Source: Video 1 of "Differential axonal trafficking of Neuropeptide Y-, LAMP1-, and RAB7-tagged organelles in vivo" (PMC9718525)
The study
The authors use dual-colour two-photon microscopy through a chronic cranial window to follow tagged organelles in thalamocortical axons of adult mice, and measure their speed, direction and pausing.

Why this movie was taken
It is part of the comparison of two organelle markers imaged simultaneously. Viral vectors injected into the thalamus of wild-type mice co-express NPY-Venus (green; marker of dense core vesicles) and LAMP1-mScarlet (magenta; marker of endo-lysosomal organelles); overlap appears white. The axons are filmed in cortical layer 1 under isoflurane anaesthesia, typically at least 3 weeks after surgery. Single merged panel. Stationary signal can include released fluorophore, organelles in other axons and autofluorescent background, so the authors analysed only moving puncta. The printed clock runs from 0 to 187.4 s, about 0.94 s per distinct frame. Scale bar 20 µm. The colours are taken from the matching figure, as the movie caption does not state them.

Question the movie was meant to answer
How do NPY- and LAMP1-tagged organelles move along axons, and do the two markers behave alike or differently?

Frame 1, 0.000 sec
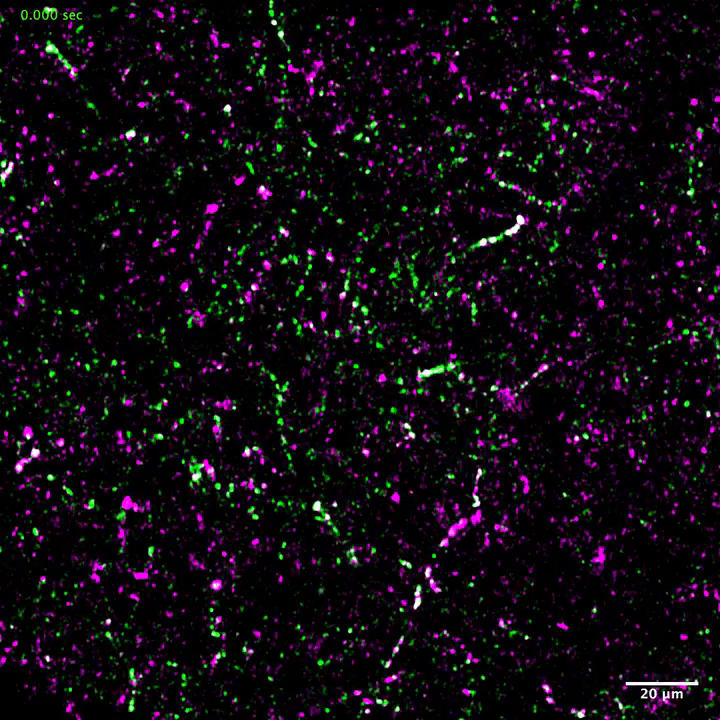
The system is the long-range supply line of thalamic neurons: their cell bodies lie millimetres below, and their axons run through cortical layer 1, where distant boutons depend on organelles hauled along microtubules. In axons generally, microtubule plus ends point away from the soma, so kinesins (KIF1A for dense core vesicles) carry cargo outward and dynein brings it back. NPY-Venus marks dense core vesicles, which are made at the Golgi and release neuropeptides. LAMP1-mScarlet marks a mixed endo-lysosomal population that includes degradative lysosomes, late endosomes and probably newly made carriers. The experiment asks whether these two cargo classes share direction, speed and pausing in a living brain.

At time zero, most puncta carry predominantly one marker, suggesting largely separate organelle pools. A minority carry both, notably along beaded rows that trace short stretches of axon within the optical section. One such axon, right of centre and running down toward the lower edge, alternates between LAMP1-rich and double-labelled stretches. Overlap could mean a shared organelle, such as a vesicle fused with a lysosome, or merely neighbours packed into a bouton below optical resolution. The scattered puncta may include released fluorophore or autofluorescence. A single frame cannot tell moving cargo from parked cargo; joint movement would be stronger evidence of a shared carrier.

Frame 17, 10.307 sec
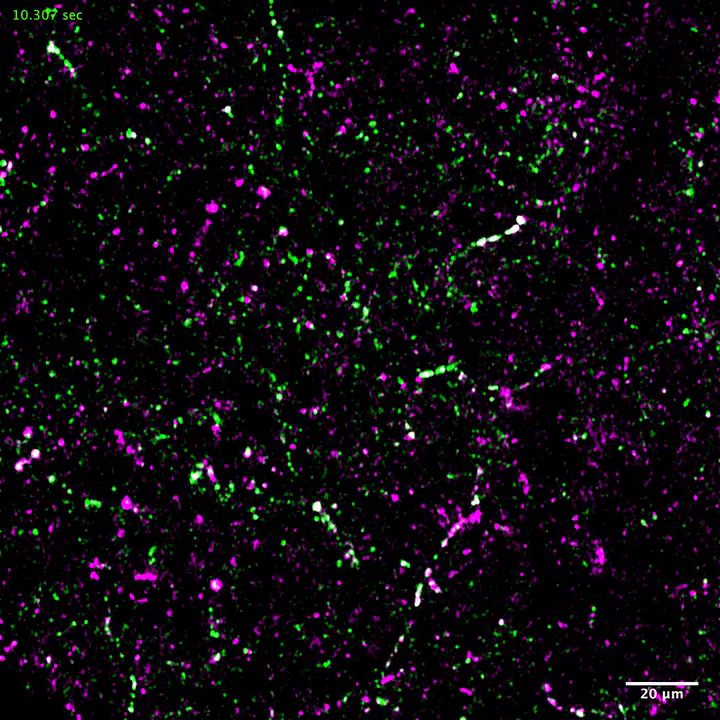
These axons hold most of their bright cargo still while fainter organelles of both markers run past. The double-labelled beads of the axon right of centre, the NPY-rich segment below it and the LAMP1-rich stretch of the lower axon keep their places. They are probably organelles held at boutons or detached from motors, although released NPY-Venus or degradative lysosomes could look the same. Both markers persist together in the brightest beads, which rules out a brief crossing but still fits either a shared organelle or close neighbours.

Moving cargo is smaller and mostly single-labelled. In a straight axon that crosses the lower axon near its distal end, LAMP1 puncta travel the same way one after another at about 1.7 µm/s, and an NPY punctum left of centre covers about 8 µm between 6 and 10 s. Speeds of 1–2 µm/s are what microtubule motors deliver; LAMP1 vesicles run outward at 1.5–1.7 µm/s in cultured axons (PMC7478246). Which way is away from the soma cannot be told here.

The beaded row above the bright axon keeps its end beads but dims between them at 10.3 s, probably a brief focus or signal dip.

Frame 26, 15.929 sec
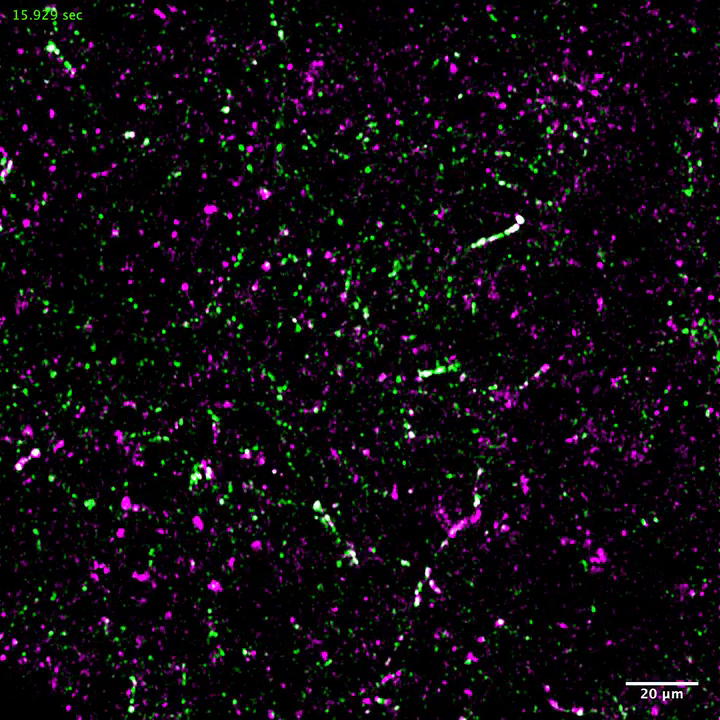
The larger organelle clusters in these axons remain parked: the double-labelled beads of the bright axon, the NPY-rich segment below it and the LAMP1-rich bend of the lower axon have now kept their places for about 16 s. This favours cargo held at boutons or released from motors over motors caught in a brief pause, and neither marker's clusters visibly leave sooner than the other's.

Endo-lysosomal carriers meanwhile travel at very different speeds. One LAMP1 punctum above the large LAMP1 cluster left of centre advances smoothly at a little over 1 µm/s, with no NPY beside it. Another, in a curved axon below that cluster, creeps at about 0.5 µm/s. Such a spread could reflect different motors, opposing motors on one cargo, or drag in a narrow axon; the movie cannot choose among these.

The beaded row above the bright axon regains its brightness between the same end beads by about 14 s, while the faint NPY row beyond that axon's tail flickers. Recovery at the same sites fits a resident row varying in focus or signal better than vesicles leaving and refilling it together.

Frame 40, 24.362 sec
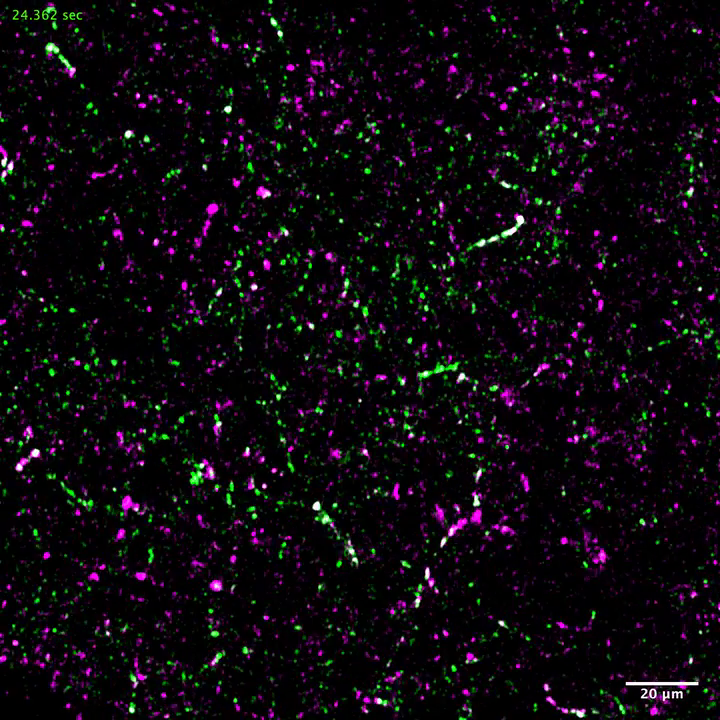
The axons' bright cargo is still almost entirely parked, now for about 24 s, while single organelles pass through the field. Because NPY and LAMP1 remain together in the bright axon while its beads do not move, their overlap shows shared location, not shared transport.

Two LAMP1 puncta follow each other down one path near the curved, NPY-beaded axon left of centre, the first from 16 s and the second from 22 s, in the same direction at about 2 µm/s. They pass resident NPY beads without stopping and carry no visible NPY. An NPY punctum in the upper field moves at about 0.9 µm/s over the same period. These puncta keep a steady course over successive seconds, as expected of motor-driven cargo and not of focus drift.

The LAMP1 trail beside the large LAMP1 cluster left of centre, already visible at 0 s, dims briefly near 16 s and recovers, so it is a resident stretch of axon, not carriers leaving the cluster. LAMP1 signal at one end of the NPY-rich segment weakens more than its NPY; local loss is possible, but fading of the LAMP1 label would look the same.

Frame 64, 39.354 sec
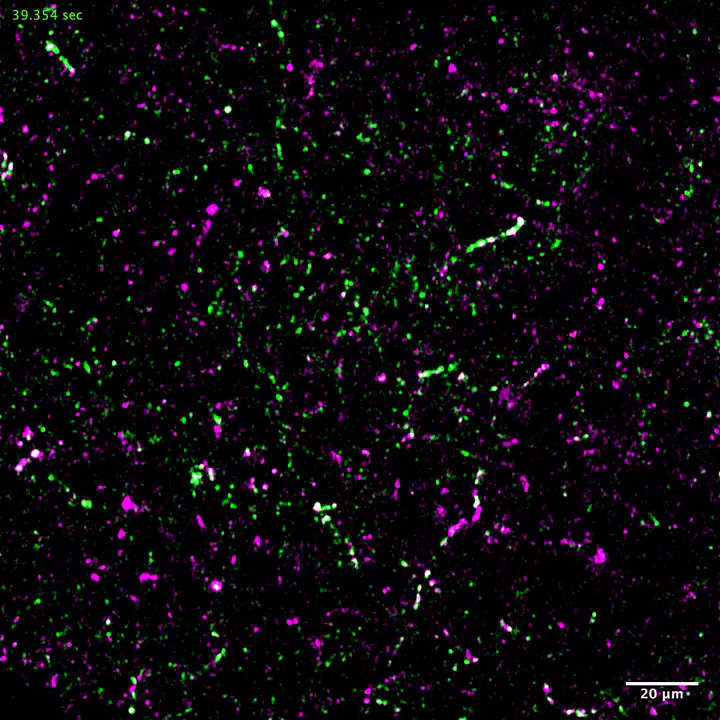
The axons still hold most of their bright cargo in place, now for 39 s, long enough for an uninterrupted 1 µm/s run to cover nearly two scale-bar lengths. The lower axon also keeps its arrangement, a LAMP1-rich bend flanked by double-labelled stretches. Its large clusters are not visibly mixing along the axon, probably because each is tethered or detached from motors.

Between the bend and the centre, a parked LAMP1 organelle lengthens from about 20 s and by 40 s shows as two puncta roughly 3.5 µm apart. The outer one is probably a carrier pulling away from the parked one; one elongated endo-lysosome thinning in its middle is also possible.

The curved NPY-beaded axon left of and through the centre contains both fixed beads and moving vesicles. From 27 to 36 s an NPY punctum runs along it at about 1 µm/s, so some of this row's changing brightness is traffic and not only focus. The LAMP1 trail left of centre persists without advancing, which supports a resident axon stretch.

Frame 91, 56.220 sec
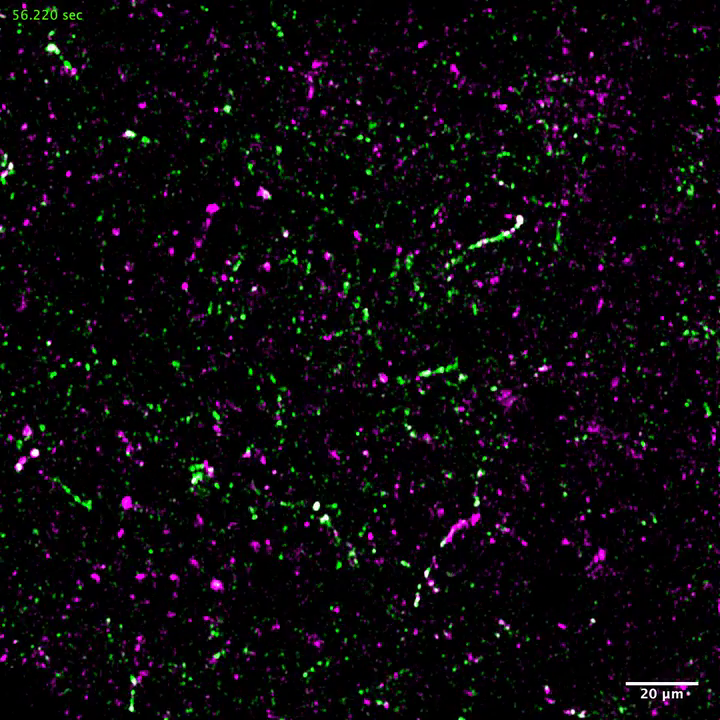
The axons' long-lived clusters are still parked at 56 s, so holding for nearly a minute looks like a stable state for both NPY- and LAMP1-tagged cargo, and mobile organelles form a separate, fainter pool. From 43 to 57 s a LAMP1 punctum near the left edge runs nearly 25 µm at about 1.7 µm/s, passing fixed beads without stopping. In an axon running away from beside the LAMP1-rich bend, other LAMP1 puncta move at about 1 µm/s in both directions, with no NPY visible on them.

NPY vesicles move too, more slowly here: one covers about 16 µm of the curved axon near the centre between 30 and 50 s, at roughly 0.8 µm/s.

In the lower axon, LAMP1 signal enters the gap between the bend and the beads beyond it. From about 46 s a LAMP1 organelle edges out of the bend, and from about 52 s another leaves the bead on the far side toward it. This local exchange shows that the two regions probably lie on one continuous axon. Above the bend, the stretch loses about half its LAMP1 signal while NPY falls much less, so organelle loss or faster LAMP1 fading is likelier than a tilt.

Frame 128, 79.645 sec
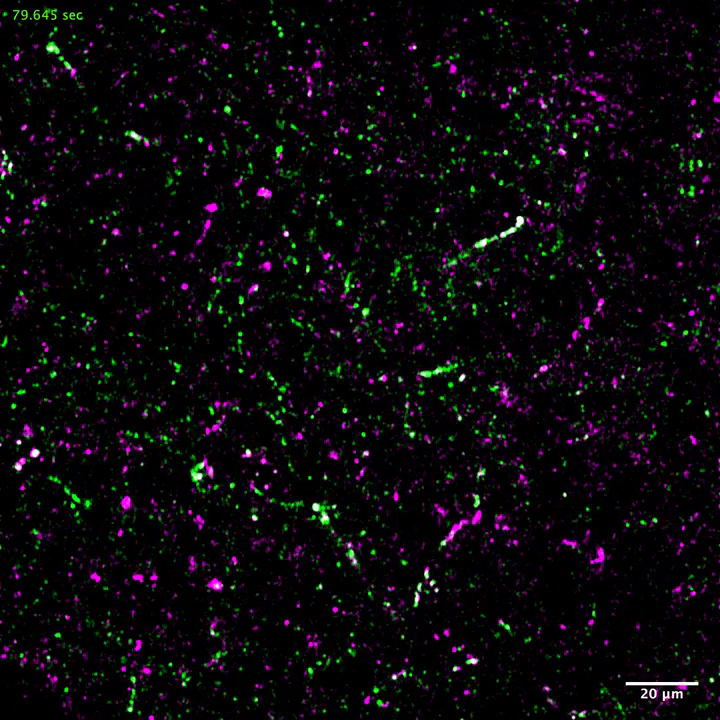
Traffic of both markers is now plain while the bright clusters stay put at 80 s. In the straight axon that crosses the lower axon near its distal end, NPY puncta run at about 1.7 µm/s from 60 to 70 s, in the same direction that LAMP1 puncta took earlier, so one axon carries both cargo types on separate carriers. In a neighbouring axon an NPY vesicle covers about 16 µm at 0.8 µm/s from 53 s, then slows. A LAMP1 carrier passing the double-labelled cluster below centre moves at about 2 µm/s, then stops for roughly 10 s.

In the lower axon, the LAMP1 organelles from the bend and from the far bead both reach the gap by about 65–70 s, and an NPY punctum there moves back to the bend's end by about 80 s. The connection then disappears because its carriers have moved on, which also supports one continuous axon.

On the bend's central side, the outer LAMP1 punctum reaches about 6 µm from its parked partner by 70 s and then fades, while the partner stays. This looks like a slow carrier leaving a parked endo-lysosome. The loose LAMP1 row right of the NPY-rich segment lies on the axon that leads into the bend.

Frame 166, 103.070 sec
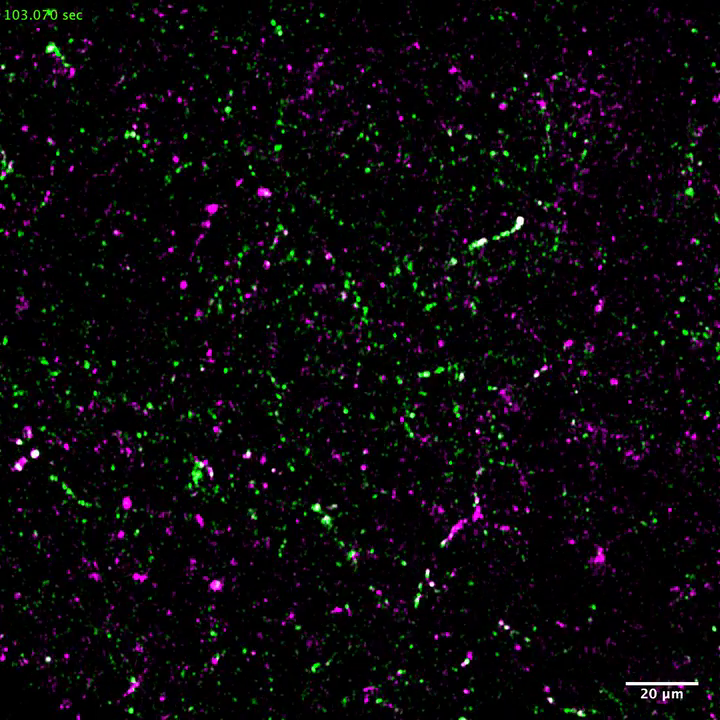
These axons keep their main organelle clusters parked past 100 s: the bright axon's double-labelled beads and the LAMP1-rich bend of the lower axon have not moved. The NPY-rich segment alternates between a continuous line and separate beads at the same sites, as expected if resident dense core vesicles fluctuate in brightness rather than travel.

The lower axon now loses an organelle from its bend. Between about 85 and 95 s a LAMP1 punctum leaves the upper end, travels about 4 µm and halts beside the NPY bead above. That bead therefore looks double-labelled because an endo-lysosome parked next to it, which shows how overlap can arise without a shared organelle.

Farther up the probable continuation of this axon, another LAMP1 carrier approaches at about 0.9 µm/s and reaches the fixed LAMP1 bead right of the NPY-rich segment by about 100 s. Elsewhere LAMP1 puncta run at 1.6 to nearly 3 µm/s, while an NPY vesicle in the curved axon near the centre moves at 1.6 µm/s and then slows below 0.5 µm/s. The outer LAMP1 punctum near the bend is gone by about 92 s; its parked partner remains.

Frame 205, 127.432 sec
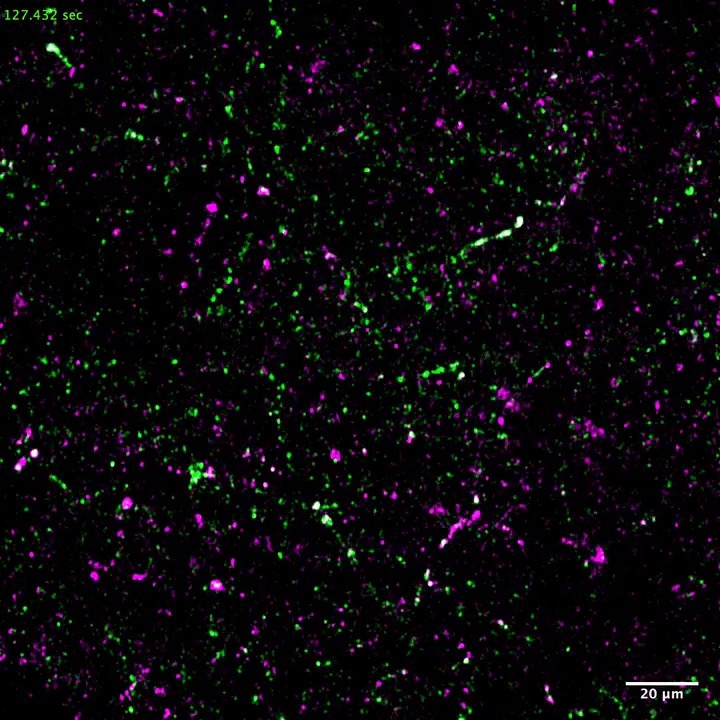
These axons still hold their large clusters in place at 127 s, and moving organelles of both markers start, stop and reverse around them. Above the LAMP1-rich bend, the LAMP1 punctum that came from it stays beside the NPY bead, so this double-labelled spot is probably two neighbouring organelles.

The path right of the NPY-rich segment leads into this axon. A LAMP1 carrier waits on it from about 103 to 117 s, then passes the fixed end bead by 123 s at just over 1 µm/s. Another has gone on toward the bend. Its changing marker balance therefore partly reports passing endo-lysosomes.

In the axon next to the one-way stream, an NPY vesicle that had run one way reappears heading back from about 111 s, bursts to over 3 µm/s near 118 s, and parks again by 122 s; its identity across the dim interval is likely, not certain. LAMP1 carriers pass the double-labelled cluster below centre in both directions at about 2 µm/s. Left of centre the curved NPY row contains a vesicle advancing at about 0.5 µm/s from 122 s among resident beads, so part of its change is transport.

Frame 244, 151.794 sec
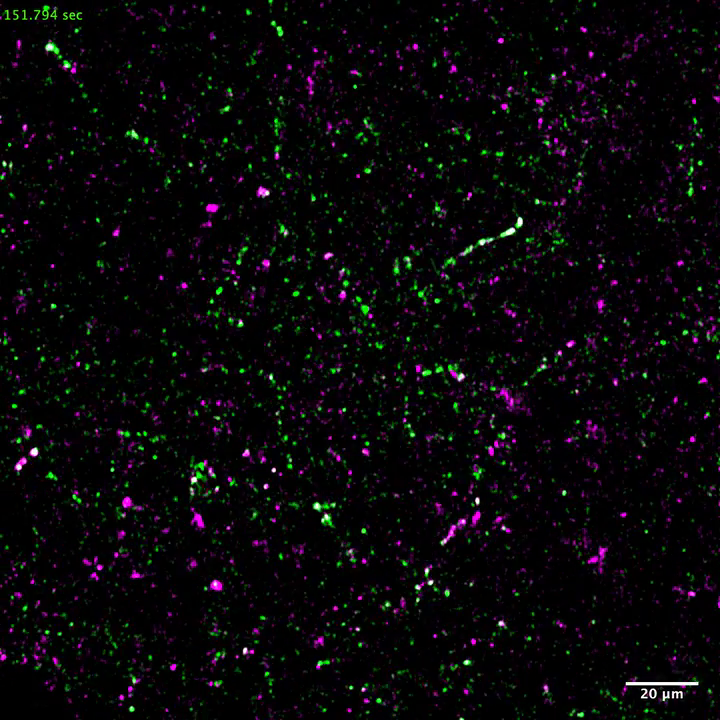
These axons have now kept their large clusters parked for over 150 s, but the lower axon's bend is exchanging LAMP1 organelles with its neighbours. From about 133 s a LAMP1 punctum leaves the bend's lower end and reaches the first bead beyond it by 143 s, at roughly 0.8 µm/s; it, or another, continues toward the tail from 147 s. On the other side, LAMP1 carriers come down the path right of the NPY-rich segment toward the bend at about 1 µm/s, one stopping short of it near 150 s. From the fixed end bead of that path another LAMP1 punctum creeps the opposite way at about 0.3 µm/s. Nearby, the axon running away from beside the bend carries LAMP1 puncta at about 1.1 µm/s. None of these carriers shows clear NPY.

NPY moves separately: a vesicle sets out along the curved axon near the centre at about 140 s at just under 1 µm/s.

The bright axon's tail dims with the rest of the field near 131 s and recovers. LAMP1 flickers at the near-central end of the NPY-rich segment, a site that held it from the start, so this is no arrival.

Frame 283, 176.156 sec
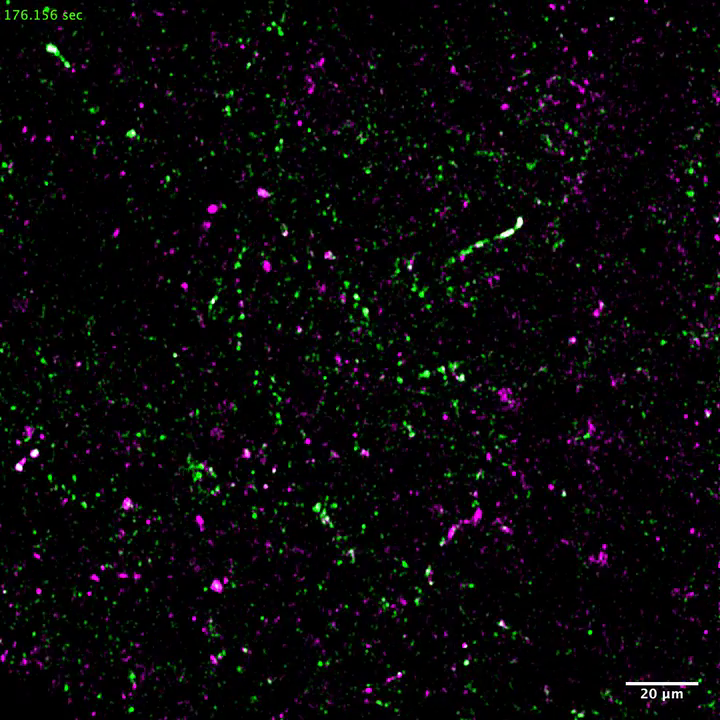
These axons keep their large clusters parked to 176 s, so nearly three minutes of retention looks like a stable resident state for both markers. The LAMP1-rich bend nonetheless gains cargo. A LAMP1 carrier comes down the axon above it at about 1 µm/s, passes the NPY beads and reaches the bend by about 175 s. A second waits some 20 µm short of the bend throughout. Beyond the bend, the LAMP1 punctum that left earlier pauses at a tail bead from about 156 to 165 s and then moves on, while an NPY punctum crosses the gap toward the tail from 170 s. The bend may be a way-station: contents turn over while the site stays.

In the axon with one-way traffic, a LAMP1 carrier runs about 25 µm at 3 µm/s from 162 s. An NPY vesicle completes some 30 µm of the curved axon near the centre at 0.9 µm/s by 173 s.

The NPY row from the double-labelled cluster below centre is a resident stretch, visible since 0 s, whose brightness flickers; its apparent lengthening at 168 s is not an advance. LAMP1 at the end of the NPY-rich segment likewise flickers rather than leaving.

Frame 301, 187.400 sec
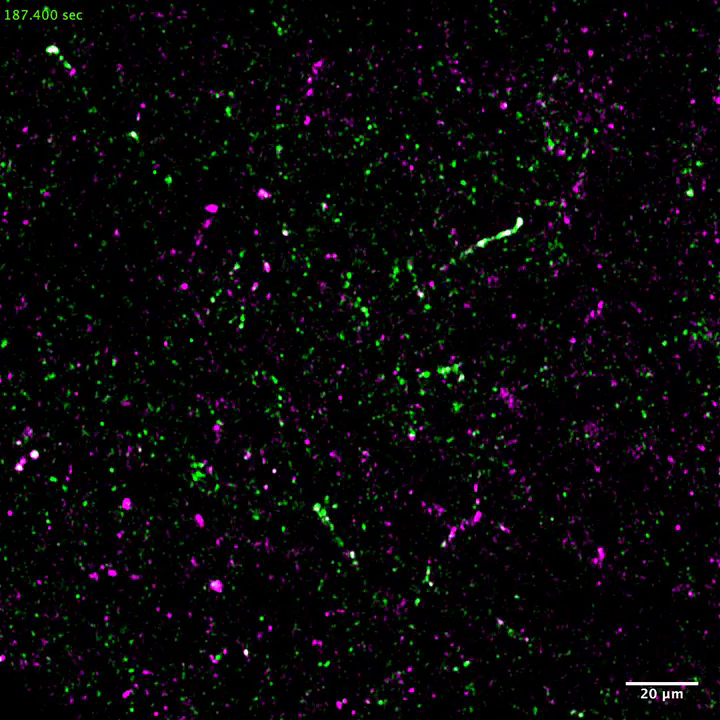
These axons end the recording with their main NPY and LAMP1 clusters still parked after 187 s, alongside a mobile pool of mostly single-labelled organelles. The LAMP1 carrier that had waited about 24 s above the bend restarts near 175 s and approaches it at about 1.4 µm/s until 184 s. Another LAMP1 punctum steps back out of the bend toward the NPY bead above at about 180 s. With NPY there weakening, the stretch turns mostly LAMP1 by 187 s. Organelle movement thus explains much of the switch, and both cargo types occupy this axon.

A LAMP1 carrier passes the double-labelled cluster below centre at about 2.6 µm/s, while NPY puncta in the curved axon near the centre move at about 1 µm/s. Both markers pause and restart, but they do so on separate carriers.

The NPY row below centre brightens again between its fixed beads, and the LAMP1 trail left of centre returns beside its unmoved cluster; neither shows an advancing front, so both fit resident cargo changing in focus or signal. Without knowing which end of each axon leads to the soma, outward and return transport cannot be named.

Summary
Thalamic neurons supply distant layer 1 axons with organelles hauled along microtubules: in axons generally, kinesins carry cargo outward and dynein returns it. NPY-Venus marks dense core vesicles that store neuropeptide, and LAMP1-mScarlet marks a mixed endo-lysosomal population. The movie shows two pools of each: bright parked cargo, and fainter organelles running between the parked sites.

From 0 to 187 s the bright axon's double-labelled beads, the NPY-rich segment below it and the LAMP1-rich bend of the lower axon keep their places, probably because resident cargo is tethered or detached from motors. Released fluorophore or autofluorescence could contribute. Meanwhile many puncta travel along axons, with pauses of seconds to tens of seconds. Some rows only flicker in place. Mean signal falls by nearly half for LAMP1 and almost a third for NPY, steadily enough to suggest bleaching, so a slow shift of balance toward NPY is not by itself organelle loss.

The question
The markers share a mode of movement but mostly not a carrier. Both move in runs interrupted by pauses, and both run in either direction across the field. In some axons traffic is mixed: one straight axon sends NPY and LAMP1 puncta the same way (LAMP1 at 1–8 s, NPY at 60–70 s, LAMP1 at 162–170 s). The curved axon near the centre carries NPY both ways, and the axon beside the bend carries LAMP1 with no clear NPY.

Among clearly followed runs, LAMP1 is slightly faster (median about 0.8 µm/s, 132 runs) than NPY (about 0.7 µm/s, 69 runs), with bursts of 2–3 µm/s in both. The gap is small, and crowded or very fast puncta are undercounted. Only 2 of the NPY runs carry clear LAMP1 and 5 of the LAMP1 runs clear NPY; joint runs are no commoner than chance. Faint partners could be missed, and weak NPY spill into the LAMP1 signal prevents a strict count. In cultured axons too, LAMP1 vesicles move largely apart from another cargo class, synaptic vesicle precursors (PMC7478246). Axon polarity is unknown, so outward and return transport cannot be assigned.

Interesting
1. The LAMP1-rich bend persists while organelles enter and leave it: one LAMP1 punctum leaves upward at 85–95 s, one leaves toward the tail from 133 s, and one arrives by 175 s from the axon above. I am fairly confident of these moves, less so that they are one axon throughout. The bend may be a way-station at a branch or bouton. A cytosolic axon fill, a synaptic marker and photobleaching of the bend would test it.

2. Double labelling belongs mainly to parked cargo. Just above the bend, a LAMP1 organelle halts beside an NPY bead at about 95 s and makes it look double-labelled, so overlap can arise from neighbours. Other persistent double-labelled beads, including a pair near the left edge, could still be vesicles fused with lysosomes. Super-resolution imaging with an acidity probe, or correlative electron microscopy, would distinguish them.

3. Between the bend and the centre, one LAMP1 organelle becomes two by 40 s, and the outer one reaches about 6 µm away by 70 s while its partner stays. This may be a carrier departing from a parked endo-lysosome, or a stretched tubule breaking. I am confident of the separation, not its cause. Faster imaging with a degradative lysosome probe would show which part stays.

